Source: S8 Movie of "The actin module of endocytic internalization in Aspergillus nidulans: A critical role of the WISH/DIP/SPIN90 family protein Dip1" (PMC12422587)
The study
The authors tag F-actin reporters and endocytic proteins with fluorescent proteins, film them in living hyphae, and test how removing or inactivating individual proteins affects actin, endocytosis and growth.

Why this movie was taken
It is part of the basic description of F-actin in hyphae, with no mutant or drug treatment mentioned. The cell expresses Lifeact-GFP (labelled GFP-Lifeact in the frame), a small peptide that binds F-actin, driven by the inulinase promoter at a level reported not to slow growth. There is one panel, in inverted grey: darker means more Lifeact signal. The discrete dark spots are what the paper calls actin patches, the sites of endocytosis. Contrast was raised so that faint signal can be seen. It is a two-dimensional time series at 5 frames per second (0.2 s apart), with a printed clock in seconds running from 0 to 119.8 s. No scale bar is visible in the first or last frame.

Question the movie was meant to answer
How is F-actin arranged in the hypha over time, both in the patches and in the fainter signal around them?

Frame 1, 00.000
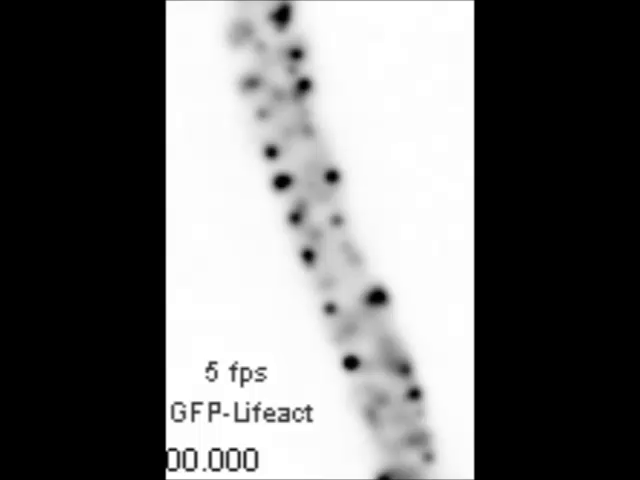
An *Aspergillus nidulans* hypha is a walled, turgid tube that grows at its tip, and it has to balance the membrane delivered by exocytosis with retrieval by endocytosis. At an endocytic site, adaptors and coat factors such as SlaB and SagA act with the membrane and cargo; in this species AP-2 works there without clathrin, which is mostly at the Golgi (PMC5338921). In fungi generally, Arp2/3 then nucleates a short-lived burst of branched F-actin that pushes the membrane inward against turgor, and the network disassembles within seconds of vesicle release. Formins build a second population, the bundled cables that serve as myosin-V tracks. Lifeact binds both, and its unbound pool adds a cytosolic haze. Sampling every 0.2 s should resolve how single patches assemble and disappear, and whether the weaker signal between them is organised.

At this moment the hypha is running many endocytic events in parallel. Dense F-actin patches line the plasma membrane on both flanks, where the cortex is seen edge-on, and their unequal Lifeact signal suggests they are at different stages, although focus also contributes. The largest may be neighbouring patches that are not resolved. Fainter, blurred spots across the width are probably patches on the upper or lower cortex. A few elongated wisps, including a smear leading to a flank patch, could be cables or moving patches; one frame cannot distinguish them. No apex is identifiable, so the growth direction is unknown.

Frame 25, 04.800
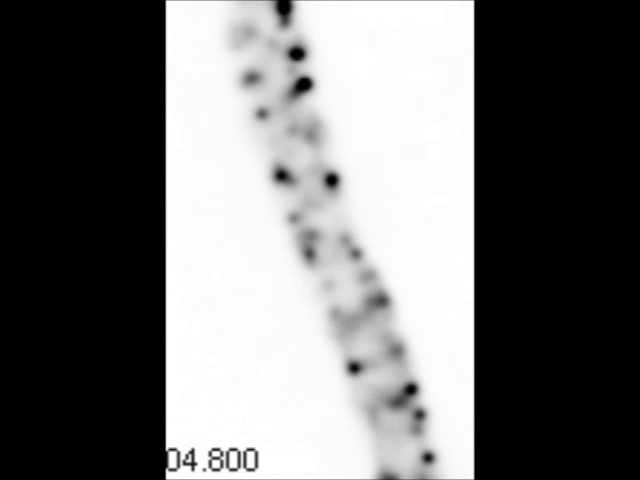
The hypha's patches are turning over out of step with one another, so each endocytic site seems to run its own clock, and one already leaves its place. On one flank, a compact patch stays put until about 1.4 s, then slides along the flank while dimming and reaches its larger neighbour by 2.6 s, which fits a detached, actin-coated vesicle better than disassembly on the spot. The joint signal dims by about 3.4 s and is strong again at 4 s almost at the same place, perhaps as the partners separate in depth. The big patch on the opposite flank loses most of its Lifeact signal between 1.6 and 3.2 s, consistent with F-actin disassembly, though moving out of focus could contribute. Farther along that flank, new patches appear and strengthen, while several others persist throughout, probably still in their assembly or plateau phase.

One long-lived patch shrinks and shifts slightly inward by 4.8 s, as expected if a vesicle is leaving the membrane. The fainter actin is not just haze: the earlier smear reshapes, a thin strand briefly lies along the cortex, and an elongated streak later adjoins a flank patch. These could be short-lived cables or moving actin-coated vesicles.

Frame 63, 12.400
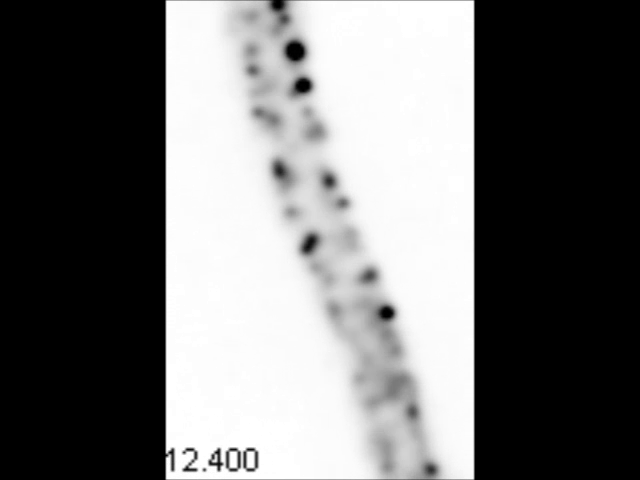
The hypha now shows much of an endocytic actin cycle at neighbouring sites. On one flank, a patch strengthens from about 6 s, peaks near 9.8 s, then loses about a third of its peak signal by 11.6 s. It does not move: a broader, weaker spot remains at the same place at 12.4 s, so partial F-actin loss or a tilt out of focus is more likely than a departing vesicle. The next site along emerges clearly by 8.6 s and keeps gaining Lifeact signal without leaving the cortex, so F-actin is probably still polymerising faster than it is lost. On the opposite flank, a strong patch loses most of its signal over about 3 s and only a trace remains by 11.2 s. The strongest patches elsewhere outlast this interval, which could reflect slow sites or overlapping events.

The fainter actin behaves differently. An oblique, web-like band across the hypha keeps reshaping after the flank patch beside it has faded. That makes a simple patch tail less likely; a cable meshwork is plausible, though out-of-focus patches could contribute.

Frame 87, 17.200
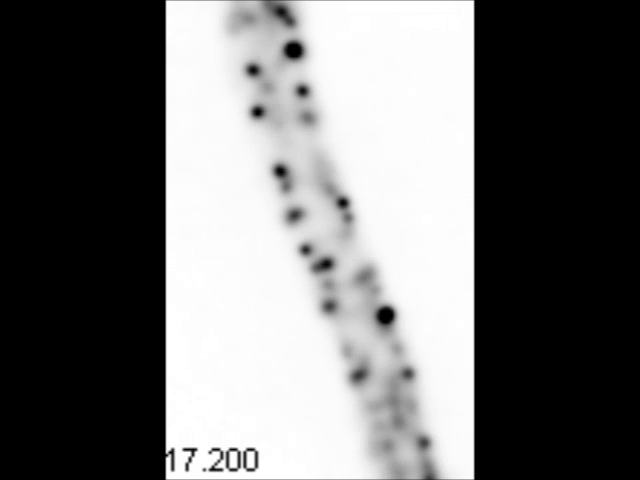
The hypha's endocytic sites now show how differently patches can end. On one flank, a blurred spot slides along the cortex from about 14.4 s, is sharp and strong only near 16.4 s, and has lost most of its Lifeact signal by 17.2 s. A moving patch crossing the plane of focus explains so brief a pulse better than a full cycle of assembly and disassembly. On the opposite flank, a dense compound patch separates after 14.8 s: one part stays at the cortex while an irregular pair lies deeper and farther along. This supports the idea that some large patches are unresolved neighbours, with one probably internalising. The two strongest patches persist throughout, as overlapping or unusually slow events might.

Another patch dims and draws out into a streak along the hypha by 17.2 s, while the site at its end brightens. The streak could be a departing actin-coated vesicle or a cable uncovered as the patch fades. The oblique web breaks into a mottled, more lengthwise network after 14 s, so this fainter actin also remodels within seconds.

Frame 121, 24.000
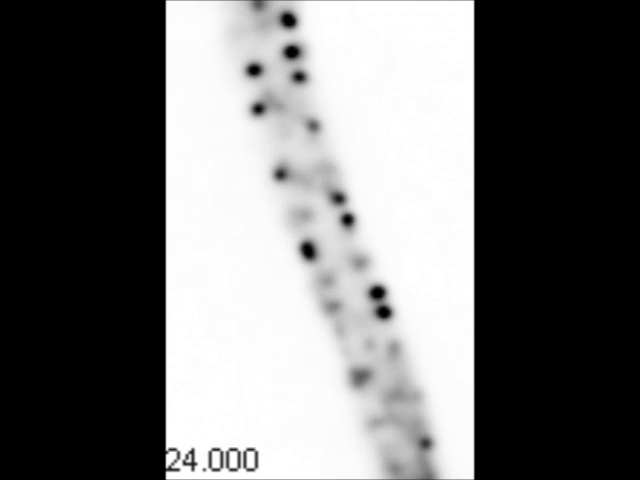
The hypha is building new endocytic sites beside established ones, which helps explain the apparently long-lived patches. Next to one of the two strongest patches, a weak site gains Lifeact signal steadily from about 18.4 s and matches it by 24.0 s, while the older patch shrinks by about a third. F-actin assembly therefore takes several seconds here, but the older patch's persistence is not explained by this neighbour, since the two stay resolved.

On the opposite flank, the deeper part of the earlier pair stays visible to about 19.4 s, then draws out into an inward streak at 19.8 s. By 20.2 s a thin arc spans the hypha from this spot to the opposite flank, and it is nearly gone by 21 s. So a mobile actin-coated structure, a short-lived cable, or both, was probably involved. One patch is left near the cortex, shifts along the flank and joins its neighbour as a dense, elongated patch at 24.0 s.

Another faint strand runs obliquely across the hypha between flank patches from about 21 s. Its length and thinness favour a short-lived cable over blurred patches.

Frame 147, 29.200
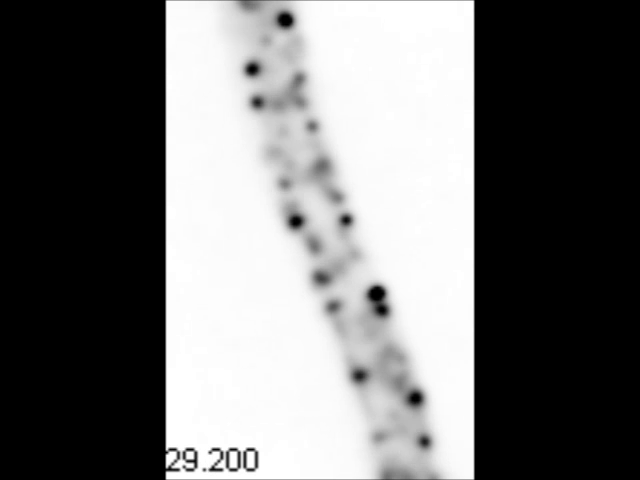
The hypha now gives its clearest view of a patch leaving the cortex. One flank patch loses most of its Lifeact signal by 25.8 s, then drifts inward as it fades, leaving only a faint spot deeper in the hypha by 28.4 s. This fits an internalised vesicle shedding its F-actin coat. On the same flank, farther along, a weak site becomes a compact patch between about 26.6 and 29.2 s, and one of the strongest pair shrinks while its partner persists.

On the opposite flank, the dense elongated patch gives way to a mottled lengthwise smear by 25.8 s; by 26.6 s a strong patch sits farther along. That is much faster than the assembly seen elsewhere, so rapid movement or return to focus is more likely than new polymerisation, though quick assembly is possible.

A fading flank patch merges into a strand that briefly spans the hypha between opposite flanks, then breaks into spots. A short-lived cable is plausible, with blurred patches contributing.

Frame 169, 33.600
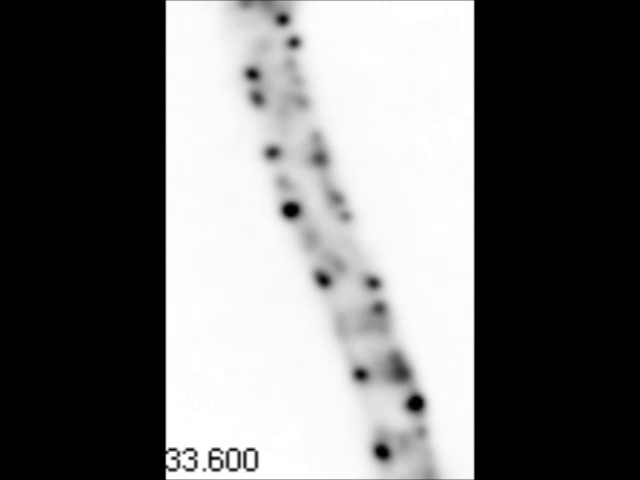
The hypha is now dismantling both members of its close pair, one after the other, so their persistence was not permanent. The older member, already the smaller, loses most of its remaining F-actin between about 29 and 31 s. The newer one holds until about 32 s, then falls to roughly half its area by 33.6 s as it begins to slide along the flank, so net F-actin loss with departure is likely, although a focus shift could contribute. Having strengthened from about 18 s, it has stood for some 15 s. Meanwhile new sites assemble elsewhere: one gains signal over about 3 s on the opposite flank, and another appears by 32.2 s next to a shrinking patch.

Other patches seem mobile. Two weak patches repeatedly merge and part, then give way to one compact patch between them by about 31.6 s; convergence or a new site could explain this. A strong patch enters view, shifts along the hypha until about 32.8 s, then slows. Such motion suggests vesicle transport or cortical drift, but successive neighbouring sites remain possible.

The diffuse network beside the persistent flank patch condenses into a denser smear, so this fainter actin is gathering locally or moving into focus.

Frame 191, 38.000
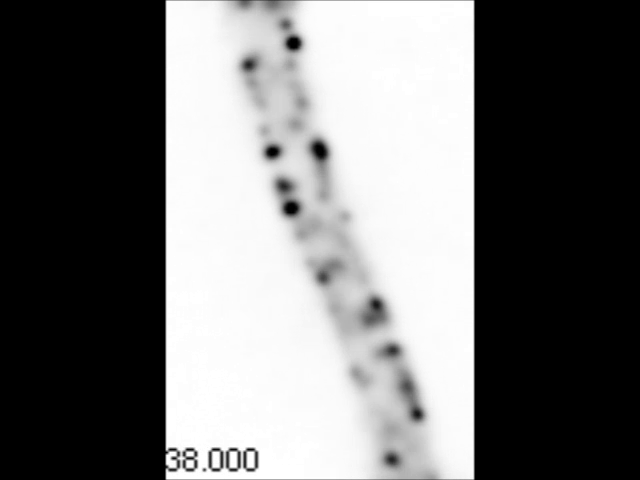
The hypha now shows endocytic patches ending at very different rates. The strong flank patch beside the condensed smear stays bright and in place until about 37.2 s, then loses much of its Lifeact signal by 38.0 s while sliding along the flank. A long stationary phase can thus end abruptly, and departure of an actin-coated vesicle fits better than disassembly on the spot. Across from it, a patch weakens gradually, edges inward around 36 s and leaves only a faint smear, which fits internalisation with actin coat loss.

Between these events, one flank patch approaches its neighbour and by 35.8 s they form a single strong spot, which looks compound again at 38.0 s. The two probably overlapped rather than fused.

The condensed smear lengthens along the flank, then resolves into a patch and a streak running to the dimming site, suggesting mixed patches and filaments. Elsewhere, a patch strengthens within about 1.5 s at the end of a lengthwise strand. The strand remains attached for roughly 3 s, favouring a cable-like structure over a motion trail.

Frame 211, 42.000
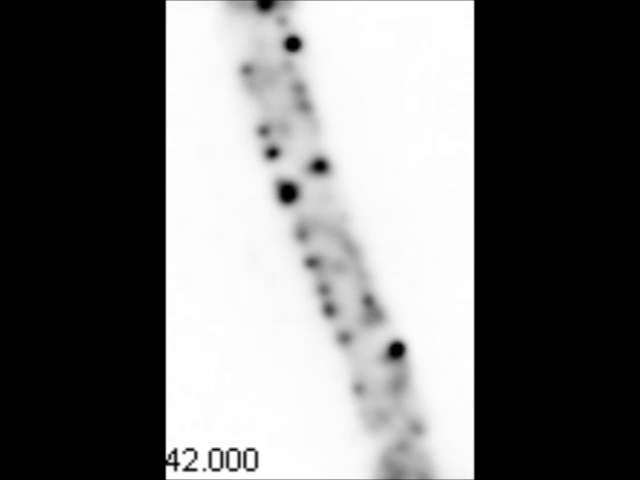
The hypha now gives its strongest evidence that part of the fainter actin is filamentous. A curved strand arcs from one flank to the other by about 39.4 s and stays recognisable through 42.0 s, outlasting changes in the patches around it, so a cable following the curved cortex is more likely than a motion trail. A second strand links opposite flanks around 39.4 s but breaks up within about a second.

Where that shorter strand met the flank, a small patch persists, and by 42.0 s it belongs to a row of weak sites. Several are probably early in actin assembly, though the smear beside them may have resolved into patches that were already there.

Across the hypha, the patch that set off near 37.2 s is still sliding along the flank and fades after about 41 s, while another site gains Lifeact signal steadily. Elsewhere, a strong patch closes on its weaker neighbour until they form one larger spot; lateral movement fits, but fusion cannot be told from overlap. The patch opposite dims from 39 s, is blurred at 41.0 s and is compact again at 42.0 s slightly farther along. Its signal never disappears, so one mobile patch moving through focus is likelier than a new site.

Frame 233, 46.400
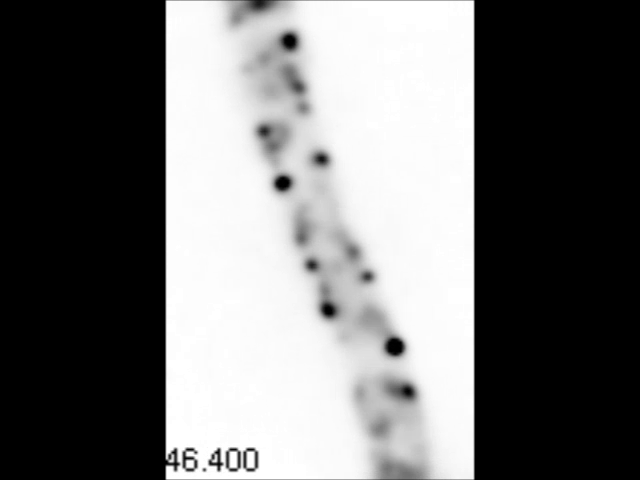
The hypha now shows its endocytic sites being sorted into those that mature and those that stall. In the row of weak sites, two gain Lifeact signal, one still strong at 46.4 s and the other slightly past its peak, while the sites beside them fade. This supports early F-actin assembly at some, but not all, of the row.

Across the hypha, the mobile patch that re-sharpened at 42.0 s dims as it drifts along the flank until about 44.2 s, then sharpens again by 46 s. Its signal stays continuous, so the same patch wandering through focus is more likely than a new round of assembly. The large merged patch becomes a single compact spot by 44.2 s and stays strong, so one component was probably lost or fully overlapped. Its smaller neighbour gives way to a smear after 45.6 s.

The curved strand weakens while two spots emerge along its flank end, one strengthening steadily. The cable may be disassembling as patches form there, or some of the arc was blurred patches. Farther along the same flank, a weak spot shifts along the cortex from about 42 s and is a strong patch with an inward streak by 45.4 s, so arrival of a moving patch is as plausible as assembly there.

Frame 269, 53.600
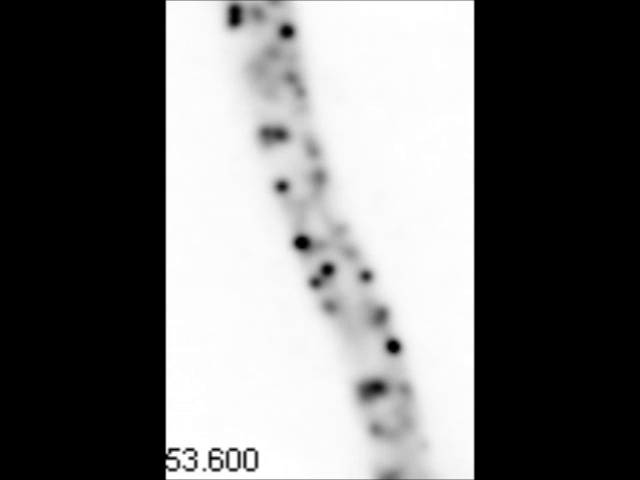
The hypha now shows a patch leaving its place while still carrying much of its F-actin. Along one flank, a smear gives way to a beaded row by 50.0 s, and two adjacent sites are dense patches by 52.2 s. One stays at the cortex. The other moves off within about a second, mostly along the hypha and slightly inward, and still has strong Lifeact signal at 53.6 s. Here departure comes before any large loss of the actin coat, whereas the patch that left near 26 s was already fading. Farther along this flank, the strong patch from 46.4 s loses most of its signal by 48.8 s.

Across the hypha, one site gains signal until about 50–51 s, then declines, while the largest patch shrinks only slowly. Beyond it, a patch dims as a faint arc links it to a new signal near the opposite flank at 50.0 s. That signal condenses and strengthens by 53.6 s, through assembly, clustering or a focus shift.

A lengthwise strand inside the cortex stays recognisable until about 51 s before becoming spotted, favouring a cable with patches superimposed.

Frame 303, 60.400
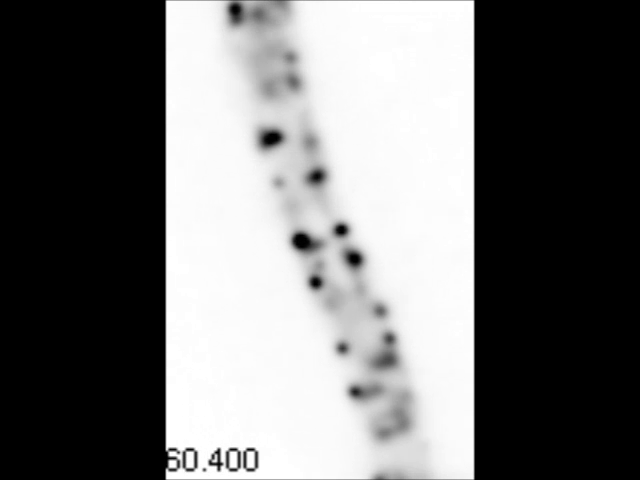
The hypha now shows that the patch which left its place by 53.6 s is wandering rather than simply dissolving. It dims to a faint spot by 55.4 s, but that spot then moves back along the hypha, and by 57.0 s a strong signal again sits against the inner side of the cortical partner. It moves away once more after 58.6 s and is weak. The dimming was therefore at least partly reversible, as expected if a mobile actin-coated structure passes in and out of focus; a second vesicle released beside the first is possible. The cortical partner keeps gaining F-actin.

On the opposite flank, the strong patch held since about 42 s nearly disappears at 54.8 s, recovers by 56 s at almost the same place, then drifts and fades by 60 s. Nearer the partner, one site assembles by 55.8 s and then holds steady. Beside it, a patch gives way to a lengthwise streak joined to a thin strand from about 57 to 59.2 s, then a strong compact patch sits within the streak's path at 60.4 s. Patch assembly beside a short-lived cable fits, as does a moving patch.

A new isolated site appears at 58.2 s and strengthens slowly, consistent with early actin assembly.

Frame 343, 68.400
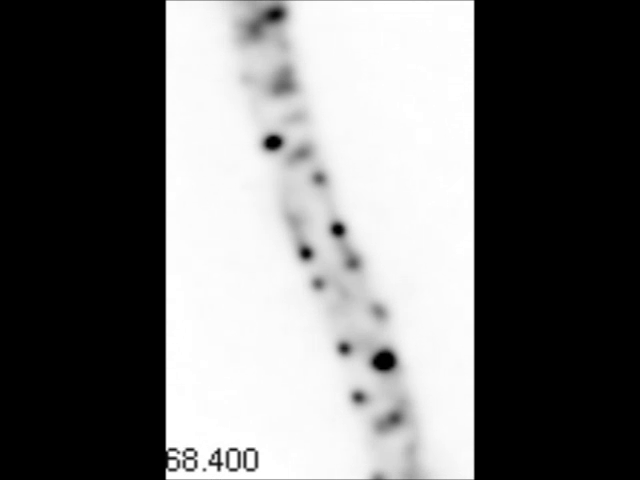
The hypha now builds its strongest actin patch in view from a diffuse precursor. On one flank, a smear gains Lifeact signal from 60.4 s, a small neighbouring spot becomes indistinguishable from it by about 65.8 s, and a dense round patch then holds to 68.4 s. Clustered sites assembling F-actin together, with convergence, would explain its size better than one ordinary site, though focus may sharpen it.

Across the hypha, a large patch loses its inner spot by 63.0 s, then shrinks steadily while shifting slightly along the flank, so net actin loss here takes over 5 s. The next patch fades by 63.0 s, brightens at 67.0 s and is weak again at 68.4 s; such a short pulse suggests a passing patch or focus change more than a full endocytic cycle.

The isolated site from 58.2 s now plateaus as a small patch. A faint strand runs along the cortex beside the shrinking patch from about 64.4 s, plausibly a cable.

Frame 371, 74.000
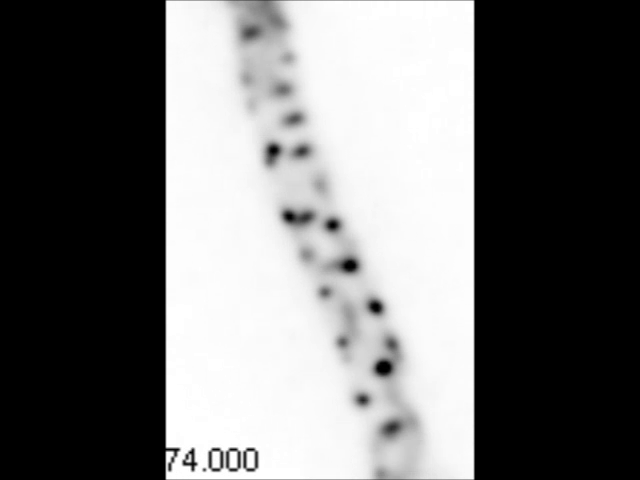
The hypha is assembling several endocytic sites at once while older neighbours lose F-actin. On one flank, a faint smear becomes V-shaped by 70.2 s and strengthens into a cortical patch joined to an inner lobe by 74.0 s, so what looked diffuse was probably at least two sites gathering actin. The next patch along fades steadily. The one beyond it brightens at 69.4 s, then edges inward and loses signal by 71.2 s, as expected for internalisation with coat loss.

On the opposite flank, a strong patch shifts slightly and collapses to a streak by 71.2 s. A compact signal then rebuilds almost at the same place by 73–74 s, which suggests a new site nearby, though focus could contribute. Two sites farther along strengthen over several seconds.

A faint strand reaches across from the fading patch to one strengthening site around 71–72 s, and its end there persists as an inward streak, plausibly a cable. The strongest patch loses more than a third of its area over this interval while its centre stays at full display darkness, so F-actin loss has probably begun there, as a smaller patch appears beside it.

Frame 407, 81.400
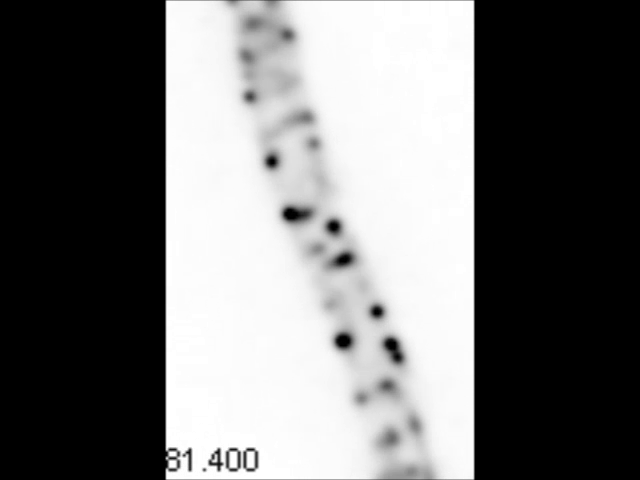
The hypha is now handing over from its strongest patch to new sites around it. That patch drifts gradually along the hypha throughout, then turns inward from about 77.6 s, while its F-actin area keeps falling; it is weak by 80.8 s. This fits a departing vesicle or cluster shedding F-actin over several seconds. Opposite it, a weak site gains F-actin steadily into a dense patch by 79.0 s and then plateaus, as the lengthwise strand beside it disappears. The thin cortical strand on the departing patch's own flank gives way to two adjoining patches, so part of it may have been early sites rather than a cable.

The inward streak thickens while attached to its patch until the two form a bar at about 78–79 s; by 81.2 s this has shortened to one oval patch shifted slightly inward. My cable reading is therefore less secure; an internalising patch or second site could contribute. In the V-shaped pair, the inner lobe peaks and then fades while the cortical lobe strengthens, supporting two independent sites. Farther along, a patch weakens into an oblique strand across the hypha, plausibly a cable.

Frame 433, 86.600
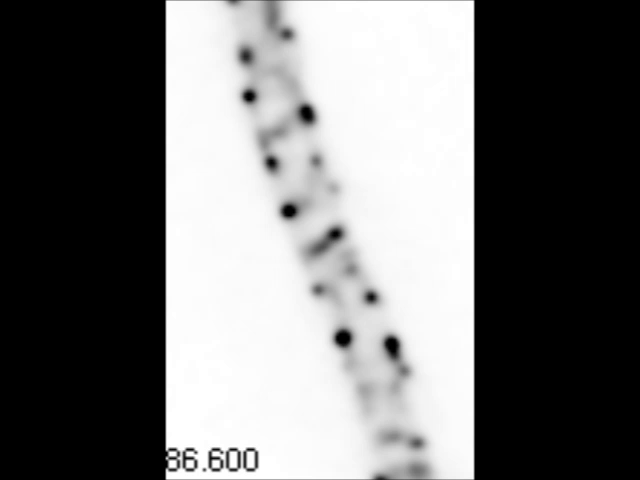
The hypha now loads F-actin onto a site at the end of a strand that stays in place. The oblique strand noted at 81.4 s remains recognisable for over 5 s, while the weak flank site at its end gains Lifeact signal from about 82–83 s and is dense by 84.8 s. That strengthens the cable reading. Farther along the same flank, a diffuse signal reaching across the hypha lengthens and by 85.8 s joins a cortical patch as a thick bar. A cable or bundle, or a row of unresolved patches, could explain it.

The next patch along sheds its inward extension, shifts along the flank and fades to a smear by 84.8 s, as expected for a detached structure losing its actin coat. On the opposite flank, the last of the V-shaped pair's inner lobe fades while its cortical partner stays strong, so the two ended as separate structures.

The dense patch that formed by 79 s stays at full display darkness, so smaller changes there cannot be read. Across from it, one member of a close pair dims into a streak, while a nearby single patch drifts along the flank and slightly inward, weakening.

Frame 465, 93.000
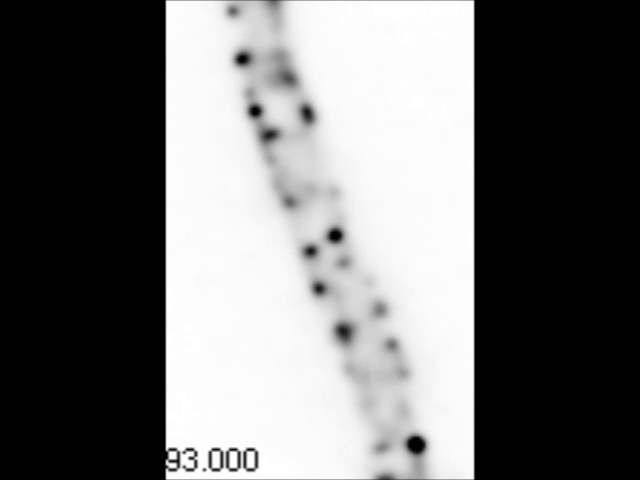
The hypha now condenses some of its fainter transverse actin into compact patches. The thick bar separates by 87.6 s and is two dense spots near opposite flanks by 88.8 s, so much of it was probably unresolved or assembling patches rather than one stable cable. The older oblique strand also gains Lifeact signal at its previously weak end, forming a wedge-shaped patch by 88.8 s. A thin link toward the opposite patch is still visible at 90.8 s, which keeps a cable beside two endocytic sites plausible.

The long-plateau patch loses F-actin from about 88.8 s to a flank streak by 90.8 s, then a broader signal returns nearby, perhaps a new site. On the same flank, one patch gives way to a close pair; one member fades as the other strengthens by 93.0 s, fitting independent site clocks. Another site dims, briefly recovers at 90.8 s, then weakens, which a second event or focus change could explain.

On the opposite flank, a weak site gains F-actin within about 2 s and becomes the strongest patch.

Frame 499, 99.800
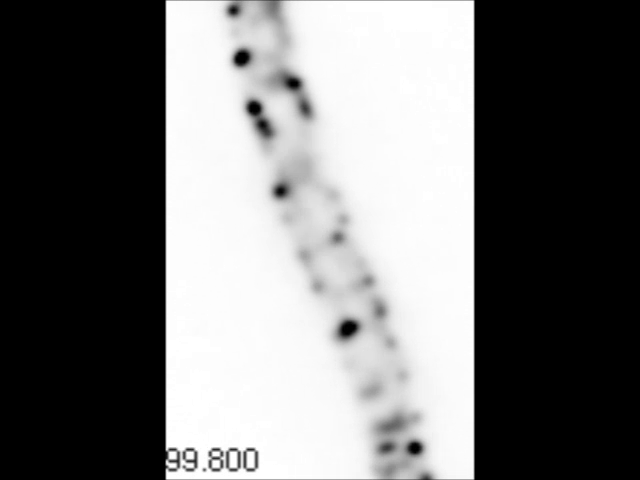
The hypha again lets only some sites in a row mature. Along one flank, several weak spots line the cortex at 94.2–95.2 s; one gains F-actin from about 96.4 s, is compact by 97.6 s and then holds, while most others fade. One neighbouring weak spot moves along the row and by 96.0 s is drawn out into a curved strand. This strand joins the maturing site toward the opposite flank at 96.4 s, then disperses into haze as the patch strengthens. A mobile actin-coated structure or short-lived cable could be involved, but a blurred row of patches on the upper or lower cortex would look similar.

Nearby, a strong patch holds until about 95.2 s, then loses Lifeact signal over 4–5 s without visibly moving inward, so its network is probably disassembling at or near the cortex. On the same flank, a smear condenses into a patch by about 95.2 s, while its neighbour weakens.

The strongest patch shrinks slowly. The site opposite it peaks near 97.6 s, then dims into a bar as a second transverse bar gathers beside it; these could be short cables or unresolved cortical patches.

